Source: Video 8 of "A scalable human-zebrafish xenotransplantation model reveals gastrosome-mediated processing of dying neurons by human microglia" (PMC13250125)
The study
The authors make microglia-like cells from human induced pluripotent stem cells and inject them into the optic tectum of 2-day-old zebrafish embryos. They film the living, anaesthetised embryos to study how the human cells behave in a brain and deal with dying cells.

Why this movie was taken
It is a test of the transplanted cells with a local injury, made by targeted laser ablation of neurons (355 nm pulsed laser, circular pattern). Green is mEGFP in the human cells (WTC-mEGFP line, unedited); host cells are not labelled. The thin circle at lower left probably marks the laser target, and the red dot and line appear to be a tracking overlay on one cell; the paper explains neither. Single panel, spinning-disc microscopy, 240 frames. The printed clock runs from 00:00 to 03:59, most likely hours:minutes, so about 1 min per frame. Scale bar length, embryo age and host genotype are not given for this movie.

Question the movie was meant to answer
Do the transplanted human cells change their shape, position or movement after a laser injury in the brain, and if so, how and when?

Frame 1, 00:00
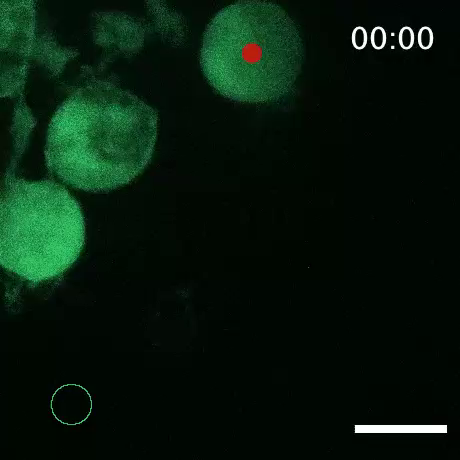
The human microglia-like cells sit rounded in the zebrafish tectum, and none yet reaches toward the presumed injury, though the lowest cell carries faint, ragged material on the side facing it. Microglia are the brain's resident phagocytes. In intact brains they usually sample their surroundings with fine, actin-driven processes, and damaged cells release ATP and other nucleotides that P2Y12-type receptors can detect, guiding processes or whole cells to the lesion, where debris is engulfed. The experiment asks whether human cells can read such cues from fish neurons killed by the laser, across a species boundary and in a still-developing brain.

mEGFP fills the cell bodies, so it reports their shape rather than their activation or signalling. Three large cells have smooth, nearly circular outlines, including the tracked one, which stands apart from the rest. One neighbour has a dim interior bordered by brighter cytoplasm, perhaps a large vacuole or phagosome, or the nucleus. Dimmer, irregular pieces and a thin strand among the cells may be processes, out-of-focus cells or fragments.

The rounding could mean an amoeboid state, incomplete settling after injection, or stress; one frame cannot separate these. No human cell occupies the circled site. Dying neurons there would be unlabelled, so any injury must be inferred from how the human cells respond.

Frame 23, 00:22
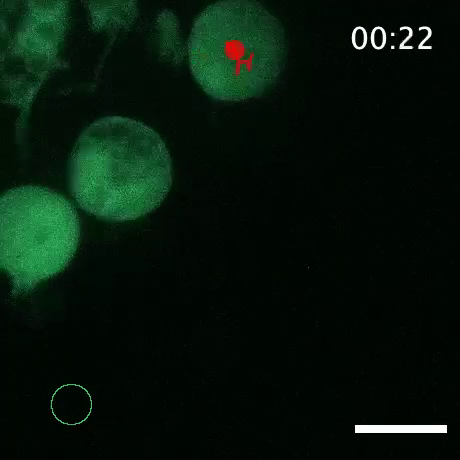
The lowest microglia-like cell sends a large process to the presumed injury within three minutes, the earliest event that fits a damage response. By 00:02 a branched, mEGFP-filled process with a swollen tip hangs from its injury-facing side, and at 00:03, more than a cell diameter long, it touches the edge of the circled site. It is less than half that length at 00:04 and gone by 00:05. Actin-driven extension toward nucleotides would fit, but appearance and loss this fast may include a process swinging through focus, and part of it may belong to a cell beyond the field. Only a short protrusion is present on that side at 00:22. A faint, speckled body near the site until about 00:14 cannot be identified.

The cell bodies stay rounded and none reaches the site. The middle cell keeps near its starting place for about 18 minutes, then shifts roughly a third of its diameter away from the cluster and somewhat nearer the site by 00:22. The tracked cell instead steps about a quarter of its diameter away from the site between 00:17 and 00:19, and the lowest cell's body barely moves in those last minutes, so shared drift cannot explain these moves. Crawling by contractile, amoeboid motility, or pushing by the surroundings, could.

The middle cell's dim interior changes shape and position, suggesting that the cell rotates or rearranges its contents, so a fixed vacuole is less convincing.

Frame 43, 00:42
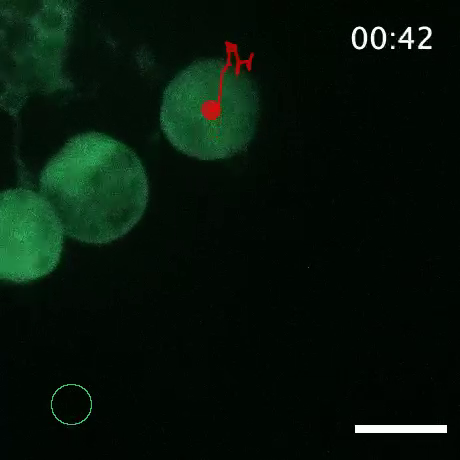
The tracked microglia-like cell now switches from lingering to directed travel, its first movement that fits a response to the injury. It stays nearly in place until about 00:29, starts slowly, then moves fastest between 00:37 and 00:40, covering nearly two-thirds of its diameter in all on a path aimed close to the circled site. The middle cell shifts the same way over less distance and comes up against the lowest cell, which moves only slightly sideways. Uniform drift cannot explain these unequal movements, though local tissue flow could.

Thin processes come and go. The tracked cell extends one toward the lower cells and the injury at 00:25, and it is almost gone by 00:32. A shorter one points the same way at 00:37, as the fast phase begins, and disappears within about two minutes. The lowest cell's injury-facing protrusions change for longer before fading, supporting intermittent probing. The tracked cell otherwise travels smooth and round, so it is probably moving by cortical contractility and weak adhesion, rather than being pulled by a lasting process. A damage signal such as ATP could steer it, but none is visible here.

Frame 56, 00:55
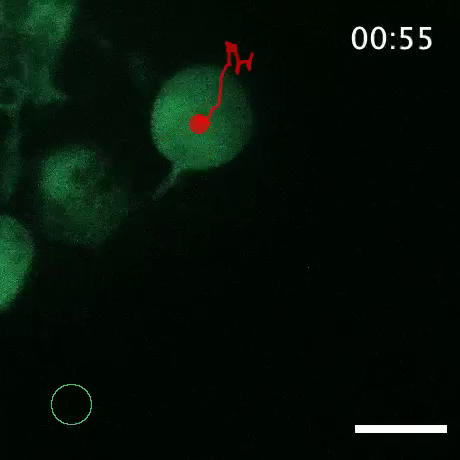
The tracked microglia-like cell slows and then extends a new process roughly toward the injury. It creeps less than a fifth of its diameter over 13 minutes, still on the injury side of its earlier path. A short stub appears at about 00:53, and by 00:55 it reaches more than a third of the cell's diameter. Growth this quick probably reflects local actin polymerisation, although a process swinging into focus could look similar. It points between the neighbouring cells and the circled site, so it could be probing either, and it is too new to count as a committed response.

The two lower cells lose contact between 00:48 and 00:51, so their earlier contact was not a stable adhesion. The lowest then moves partly out of view, downward but also sideways. The middle cell dims and its edge blurs while its neighbours stay bright, which rules out general bleaching. It is probably leaving the focal plane, though leakage of mEGFP from a dying cell remains possible.

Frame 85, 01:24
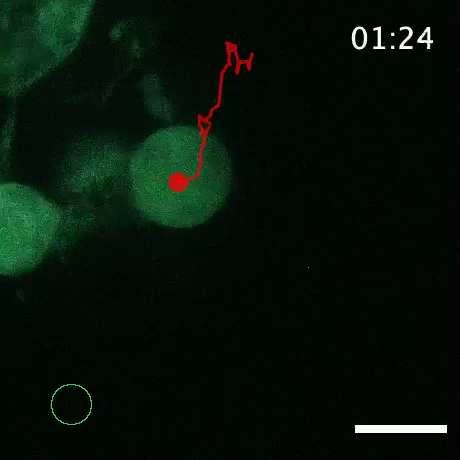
The tracked cell makes a second directed run, but its neighbours now complicate a simple injury-homing story. Its new process is gone by 01:00, so the process was transient and did not tow the cell. The cell then travels about half its diameter, mostly between 01:00 and 01:14, still rounded and closer to the circled site. This pause-probe-move sequence resembles the first run and fits amoeboid crawling. It next slows and shifts sideways against the middle cell, so contact may be stalling or redirecting it.

The lowest cell returns into view and moves away from the injury, and by 01:24 its edge is drawn out toward the middle cell. Such opposing movements rule out uniform drift and make attraction between neighbours, or crowding, a real alternative to damage chemotaxis.

The middle cell regains a rounded outline with dark inclusions, possibly vacuoles, before blurring again. Its recovery favours focal shifts over mEGFP leakage as the cause of its earlier dimming.

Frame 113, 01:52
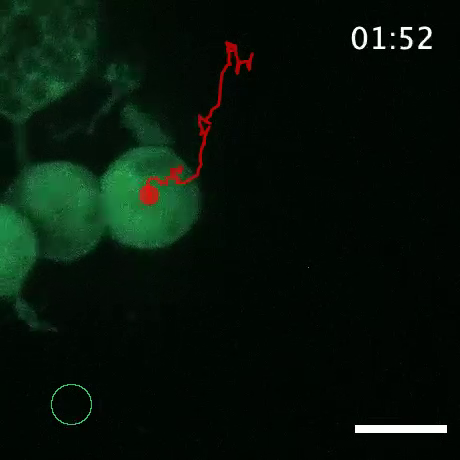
The tracked cell closes on its neighbours and on the circled site, but much of its progress may be carried rather than crawled. It stalls and backs up slightly until about 01:33, then slides toward the middle cell until 01:47 and moves toward the injury by 01:52. The lowest cell, the large vacuolated cell and the dim processes shift toward the injury side by similar amounts, so tissue movement or specimen drift probably adds to this step. Its sideways approach is more clearly its own. Earlier unequal movements excluded uniform drift alone, not a shared component.

The lowest cell retracts its drawn-out edge by 01:29, later presses against the middle cell, and by 01:52 shows a bent process on its injury-facing side. This could be renewed probing, or a process entering focus.

The large cell now looks foamy, probably with vacuoles or phagosomes, but mEGFP cannot identify their contents. The middle cell's renewed brightness further supports focal shifts over mEGFP leakage.

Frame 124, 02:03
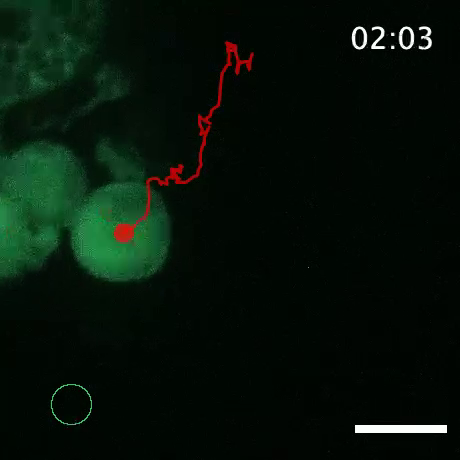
The tracked cell makes another run toward the presumed injury, and this time its motion is more clearly its own. It covers nearly half its diameter, fastest just after 01:52, then slows after about 01:58. Meanwhile the middle cell slides the opposite way, mainly after 01:59, and the foamy cell does not follow the tracked cell, so shared drift cannot account for the run.

The tracked cell's injury-facing side puts out thin processes at about 01:54 and a short one around 01:58; both are gone by 02:01. The cell stays round and slows as the second appears, so lasting traction by these processes is unlikely. Dim material on its trailing side keeps pace, suggesting an attached rear process, or a fragment being dragged.

The lowest cell loses its bent process, then reappears with a lobed edge beneath the middle cell. Ruffling or blebbing could explain the lobes, and its advance may push the middle cell away. The tracked cell's path still fits damage chemotaxis, but crowding could contribute.

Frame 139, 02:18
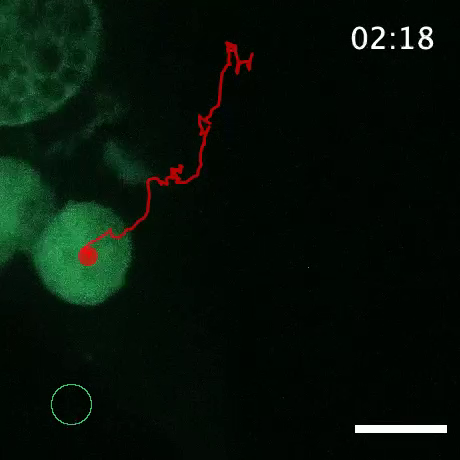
The tracked cell makes another step of nearly half its diameter, but its direction now follows its neighbour as much as the injury. It mostly slides sideways until about 02:10, moves fastest to about 02:13, then turns more directly toward the circled site and slows. The middle cell retreats the same way over a similar distance while the foamy cell keeps its side edge in place, so whole-field drift is unlikely; contact following or local tissue flow could contribute alongside damage chemotaxis.

The tracked cell presses against this neighbour and briefly forms a blunt point toward it around 02:16, then becomes mostly round again, with no lasting process toward the injury. The dim material behind it stays put as a gap opens, so the earlier idea that it was attached or dragged now looks wrong.

The foamy cell comes into sharper focus, packed with round compartments that exclude mEGFP. These are probably vacuoles or phagosomes, perhaps from earlier uptake, but no engulfment is visible here.

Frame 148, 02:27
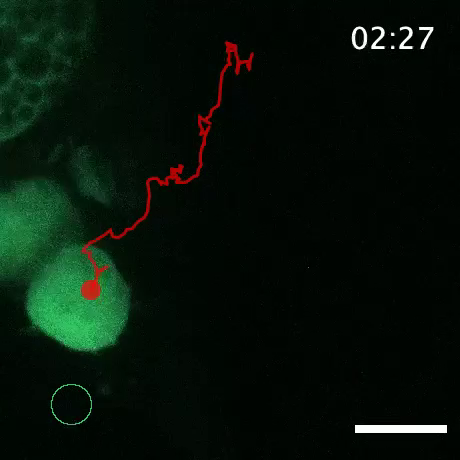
The tracked cell now polarises as it runs toward the presumed injury, the clearest sign so far that it is driving its own movement. Until about 02:22 it advances only slightly and the middle and foamy cells shift the same way, so much of that step may be shared tissue movement or drift. After 02:24 it covers about two-fifths of its diameter in three minutes while those neighbours barely move.

During this run the cell gives up its round outline for a broad, angular front and a narrower rear beside the middle cell. Actin-driven expansion in front with actomyosin contraction behind would produce this shape, although squeezing past its neighbour could too. Stronger mEGFP at the front probably means more cytoplasm there, or a better-focused region. Small, short-lived projections appear near the front at 02:26 and 02:27.

Heading almost straight for the circled site favours damage chemotaxis over following its neighbour, but the cell has not reached the site and no engulfment is visible.

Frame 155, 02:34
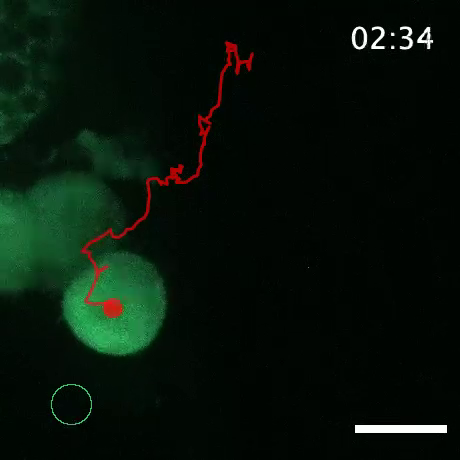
The tracked microglia-like cell drops its heading toward the presumed injury and veers sideways, so the polarity seen at 02:27 was not a stable commitment. It slips by about a third of its diameter over seven minutes, mostly after 02:28, ending no closer to the circled site.

Its broad, angular outline gives way to a tapered side opposite the direction of travel, clearest around 02:29–02:32, and it is nearly round by 02:34. That resembles a rear drawn in by actomyosin contraction. Faint strands beside this trailing side around 02:28–02:30 could be retraction fibres or short-lived probes.

A blurred neighbour, probably the middle cell, bulges the same way and now overlaps a brighter cell behind it; the dim pieces shift similarly. The foamy cell's visible edge recedes instead, though it is also losing focus. Whole-field drift alone therefore fits poorly, but crowding or local tissue flow could have pushed the tracked cell. This weakens the case for continuous damage chemotaxis without excluding the earlier runs.

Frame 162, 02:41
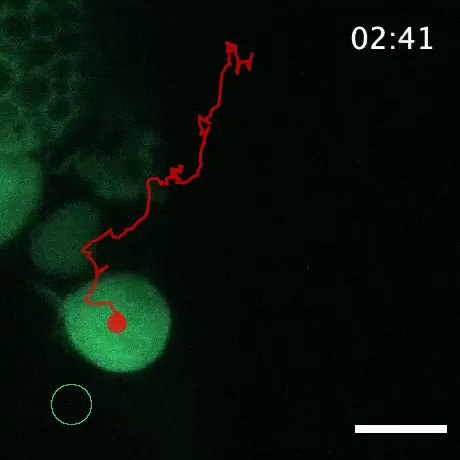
The tracked microglia-like cell resumes a slow advance on the presumed injury and starts probing again, without committing to a run. It creeps about a sixth of its diameter, mostly in the last two minutes, and ends nearer the circled site than at any time so far.

It stays round until 02:36, then fine projections appear on its injury-facing flank from about 02:38. By 02:40 its injury-facing side is broad and angular, and a minute later the cell is rounder, with a thin process beside the middle cell, pointing away from the site. Such quick turnover suggests local actin protrusion and cortical contraction, without one stable leading edge. The late process could be a new probe or a retraction fibre.

Between 02:39 and 02:41 the middle cell resolves into a smaller, separate oval, the brighter cell behind it recedes, and the foamy cell's compartments sharpen. These joint changes suggest a shift in focal depth, so the apparent separation, and part of the tracked cell's reshaping, may be optical. The site remains unreached.

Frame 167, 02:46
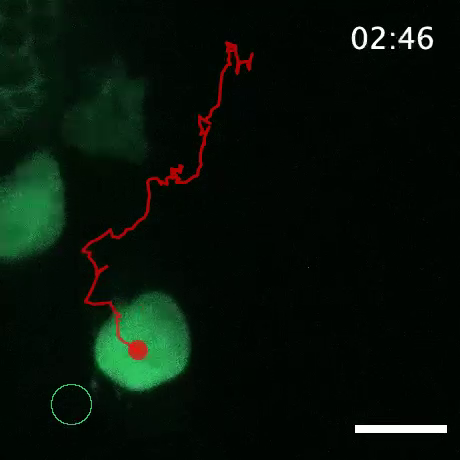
The tracked microglia-like cell first gains ground on the presumed injury, then slides past it while drawing in its rear. It moves about a third of its diameter, but the approach comes almost entirely in the first two minutes; later it drifts sideways, so its body ends no nearer the circled site than it began.

At 02:42 the body tapers into the thin process seen at 02:41, which points away from the cell's travel, then shortens to a stub by 02:45, with a ragged piece left just beyond it, and is gone by 02:46. This favours a retraction fibre over a new probe, with actomyosin contraction probably pulling in an adherent tail. Fine projections on the injury-facing side at 02:45 also largely vanish within a minute, so any probing there is brief.

The middle cell fades from view, probably leaving focus. The dim material changes outline every minute and gathers into one ragged patch moving away from the injury, so it is probably a thin, ruffling cell rather than debris. These opposing movements rule out uniform drift.

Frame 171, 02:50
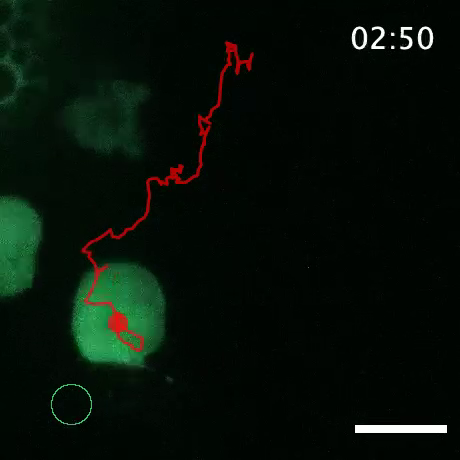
The tracked microglia-like cell reverses its last slide and swings sideways around the presumed injury, so its closest approach has not become capture at the site. It barely moves in the first minute, then travels back by about a third of its diameter, fastest between 02:48 and 02:49. Because this path runs almost at right angles to the site, the cell's distance from it grows by only about a tenth of a diameter and shrinks again by 02:50. The ruffling cell and foamy cell stay nearly in place, so whole-field drift is unlikely; the bright neighbour also moves sideways, so local tissue flow could contribute.

At 02:47 the injury-facing flank splits into unequal lobes around a notch, with faint projections nearby, but the cell closes the notch within a minute. By 02:50 that side has flattened, and a thin strand ending in a small bright spot trails from its rear corner. Its direction, opposite to travel, favours a retraction fibre left on an adhesion as cortical contraction draws the rear in, although a new probe is possible. The cell may be searching along a shallow damage cue or deflected by a physical barrier; neither is visible, nor is engulfment.

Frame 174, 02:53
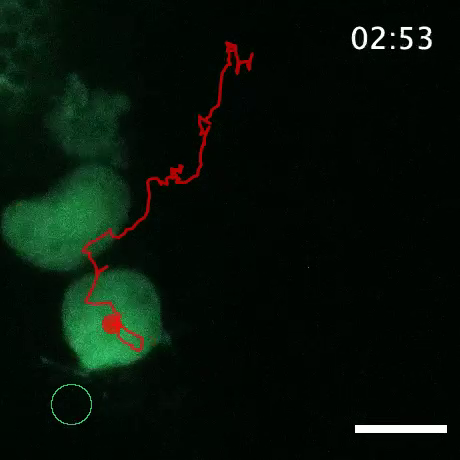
The tracked microglia-like cell ends its sideways swing and turns its shape back toward the presumed injury, while its bright neighbour makes the larger move. The tracked cell's body shifts sideways by less than a tenth of its diameter, but its flattened injury-facing side narrows by 02:51 and forms a blunt, mEGFP-rich point aimed near the circled site by 02:53. Faint processes fan out beside this point, so local actin protrusion is probably rebuilding a front, although the brightness may only reflect more cytoplasm there. The trailing strand is gone by 02:51, and a new stub on the far flank from 02:52 may be another retraction fibre.

The bright neighbour sweeps into view, advancing about one cell diameter, fastest in the first minute. It comes up against the tracked cell at 02:52, then bends into a kidney shape, its broad lobe extending toward the ruffling cell. Such deformation suggests active amoeboid crawling, and the two cells' opposing motions rule out uniform drift. The neighbour heads past the tracked cell rather than toward the site, so injury alone does not explain its movement.

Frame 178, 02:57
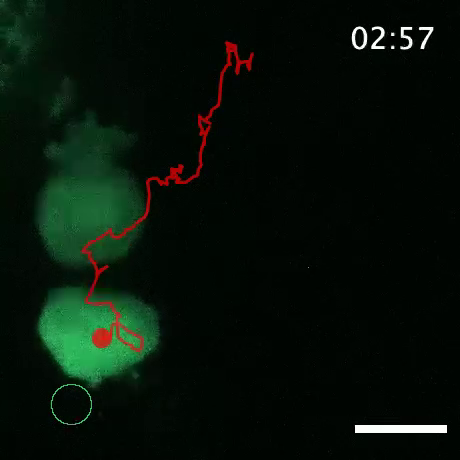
The tracked microglia-like cell converts its rebuilt front into an advance, bringing its body closer to the presumed injury than before. It moves nearly a fifth of its diameter, steadily until 02:55, pausing, then stepping obliquely. Its rear shrinks to a dim lobe at 02:55, is set off by a notch at 02:56 and is largely drawn in by 02:57. The rear moves farther than the front, leaving the cell shorter and wider, as expected if actomyosin contraction pushes cytoplasm forward.

The far-flank stub now looks less like a retraction fibre, because the cell body expands into its position by 02:55; it was probably a protrusion.

The bright neighbour withdraws its side lobe and rounds up, dimming as it probably leaves focus. It does not follow, and a gap opens, so uniform drift cannot explain the advance. The ruffling cell shifts toward this neighbour, apart from one separated patch.

Fine projections come within a small fraction of a diameter of the circled site's edge, consistent with local probing, but none enters it and no engulfment is visible.

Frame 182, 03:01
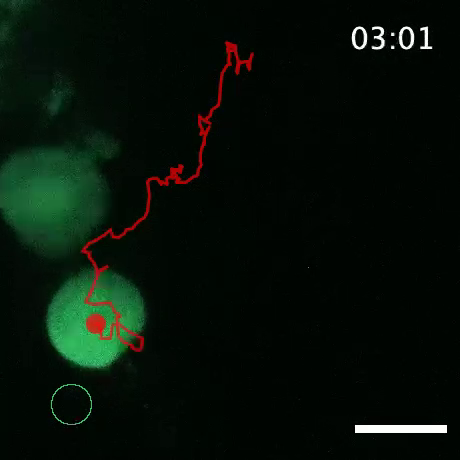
The tracked microglia-like cell gives up its advance on the presumed injury, pulling back and rounding up just short of the circled site. The body shifts back by about a sixth of its diameter, mostly between 02:58 and 02:59, and hardly moves in the last minute. As it retreats, a smooth lobe swells from its rear beside a notch; the lobe then merges with the body, leaving a nearly perfect circle by 03:01. Pressure-driven expansion at a weakened rear cortex, then even actomyosin tension, would explain this loss of polarity. The rear retraction seen at 02:57 was therefore only temporary.

Separate-looking projections persist beyond the injury-facing side until 02:59, then largely vanish. They may be probes or retraction fibres left as the front withdraws; neither brought back visible cargo.

The bright neighbour slides sideways by about 0.4 diameters, accelerating after 02:59, while the separated dim patch hardly moves. Uniform drift is unlikely, although local flow remains possible. An approach followed at once by withdrawal suggests local sampling or a barrier rather than steady chemotaxis.

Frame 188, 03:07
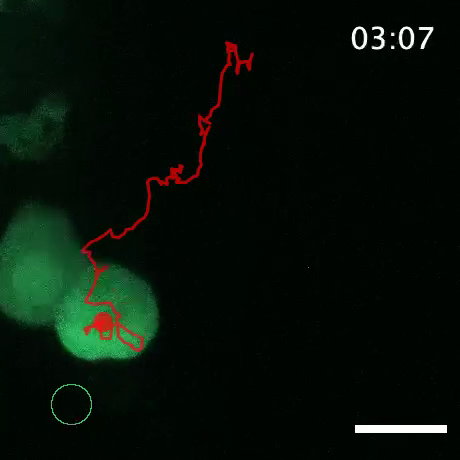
The bright neighbour now becomes the main mover: it crawls toward the tracked microglia-like cell and the presumed injury, and the tracked cell gives way. The neighbour barely advances until 03:03, stretches into an oval by 03:05, then meets or overlaps the tracked cell at 03:06. Its front surges ahead and its rear draws in during the last minute, as expected from protrusion followed by actomyosin contraction. The dim ruffling material stays behind, so whole-field drift cannot explain this advance.

The tracked cell first gains about a seventh of its diameter toward the circled site by 03:03, becoming angular with a temporary notch at its rear. It rounds up by 03:04, then slides sideways and slightly back by about a fifth of its diameter after 03:05, as the neighbour arrives. That timing suggests pushing or contact repulsion, although the neighbour's blur means they may lie at different depths. The neighbour's new heading fits a shared damage cue or attraction between cells; neither has reached the site.

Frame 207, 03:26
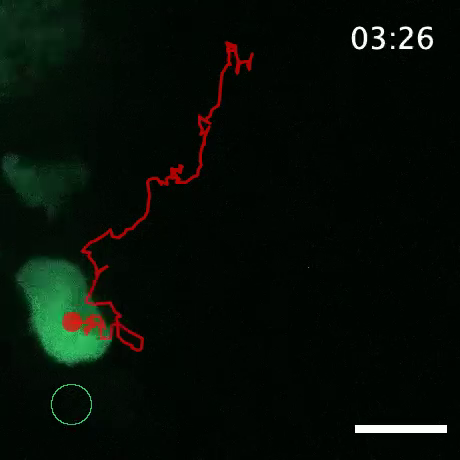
The tracked microglia-like cell holds its post just short of the presumed injury for about 16 minutes, but sends a thin process into the site, the first time in this movie that its own material enters it. The process points to the circled site's edge at 03:10, crosses the site and extends past its far side at 03:11, and still lies inside at 03:12–03:13, almost continuous with the cell body. By 03:14 it is back out, and only a small spot remains between cell and site at 03:16. This fits a process sampling the lesion and withdrawing; it brings back no visible cargo. Meanwhile the body only shifts slightly back and forth.

Between 03:23 and 03:26 the cell abruptly loses its round shape: it bends, with a broad lobe pointing away from the injury, and shifts sideways by nearly a third of its diameter. Cortical contraction with a pressure-driven or actin-driven protrusion could do this. The lobe points toward where the bright neighbour was last seen, so contact-seeking or crowding may matter more than damage.

That neighbour withdraws by 03:13 and only partly reappears, which weakens the idea that it was homing to the injury. The ruffling cell instead shifts injury-ward by about half a cell diameter.

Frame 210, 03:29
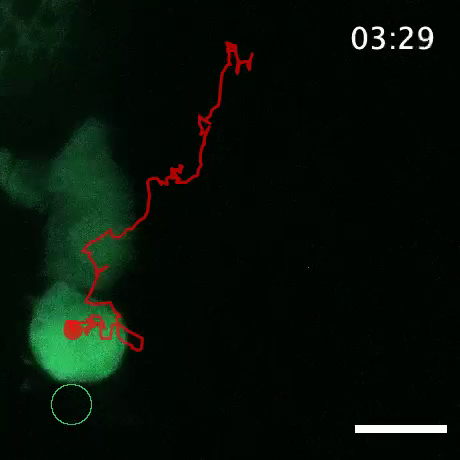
The tracked microglia-like cell takes its far-side lobe back into the body and pushes forward, bringing its front almost to the edge of the presumed injury. The lobe broadens but persists at 03:27, then shrinks to a small peak by 03:29 as the cell becomes nearly round. Over the last two minutes the front gains about a sixth of a diameter, so actomyosin contraction at the rear is probably driving cytoplasm forward.

A dimmer neighbour, probably the bright one from before at another depth, appears at 03:27, sweeps about a cell diameter across the tracked cell's rear by 03:28, then stretches into a long column tapering away from the injury. Such reshaping suggests active crawling, though part of it may be the cell entering focus.

The lobe disappears as this neighbour arrives, so pushing or contact repulsion now fits better than the contact-seeking suggested at 03:26. A damage cue could still set the heading, but the cell has not entered the site and no engulfment is visible.

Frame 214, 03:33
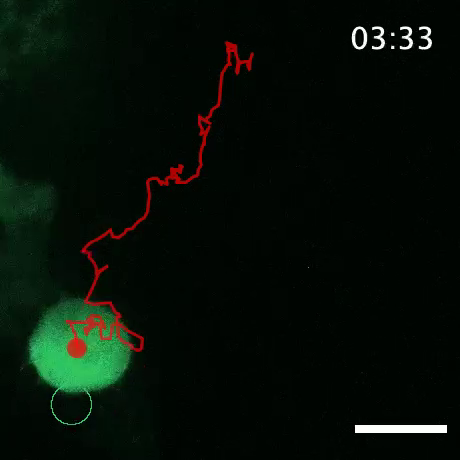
The tracked microglia-like cell now brings its body across the near edge of the presumed injury, for the first time in the movie, although only a thin slice overlaps the circled site. Its front eases back slightly until 03:31, advances by 03:32, then moves fastest in the last minute. The cell gains nearly a fifth of its diameter after 03:31, or little more than a tenth net of the backward step. The peak at its rear flattens by 03:30, and between 03:32 and 03:33 the rear moves in with the front, leaving the cell a little wider and shorter. Rear actomyosin contraction could drive this, but the dim patch beside the cluster also shifts injury-ward by a similar amount, so tissue movement or drift may share the credit.

The column-shaped neighbour gives way to a separate oval at 03:30 and vanishes by 03:31. Its stretching at 03:29 is therefore weaker evidence of crawling; overlapping cells or focal changes may have produced it. Short, fine projections edge the tracked cell's injury-facing flank, fitting local probing. Overlap in this view does not establish contact in depth, and no engulfment is visible.

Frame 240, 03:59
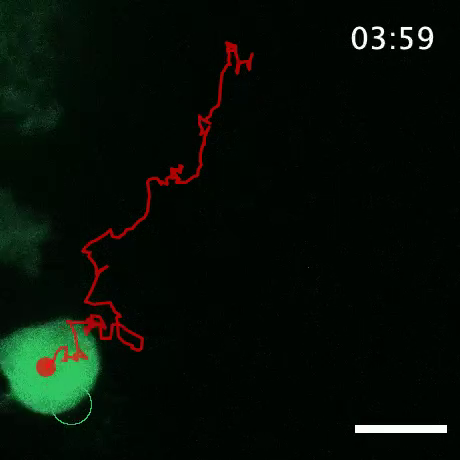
The tracked microglia-like cell finally sends much of its front into the presumed injury, withdraws, then returns off to one side. Its front covers about two-fifths of the circled site at 03:34 and eases back within a minute; the cell turns angular, and fine projections cross to the far side from 03:37 to 03:41 as the body pushes in again. At 03:46 it spreads a broad base over nearly all of the site while elongating, and branched processes fan out beyond the far edge until 03:49. By 03:50 the front narrows, with a bent process beyond the far edge; by 03:54–03:55 the cell is rounded back to the near edge. Actin-driven protrusion followed by cortical contraction would explain this cycle, and the processes may be probes or retraction fibres.

Between 03:55 and 03:59 the body moves about a quarter of its diameter, sideways and injury-ward, again covering more than half of the site. The dim ruffling cell barely shifts then, so uniform drift is unlikely.

Over four hours the cell's stop-and-go approach, ending in repeated contact in this view, fits damage sensing with local sampling. Without an uninjured control or labelled neurons, crowding and spontaneous roaming remain possible, and no engulfment is visible.

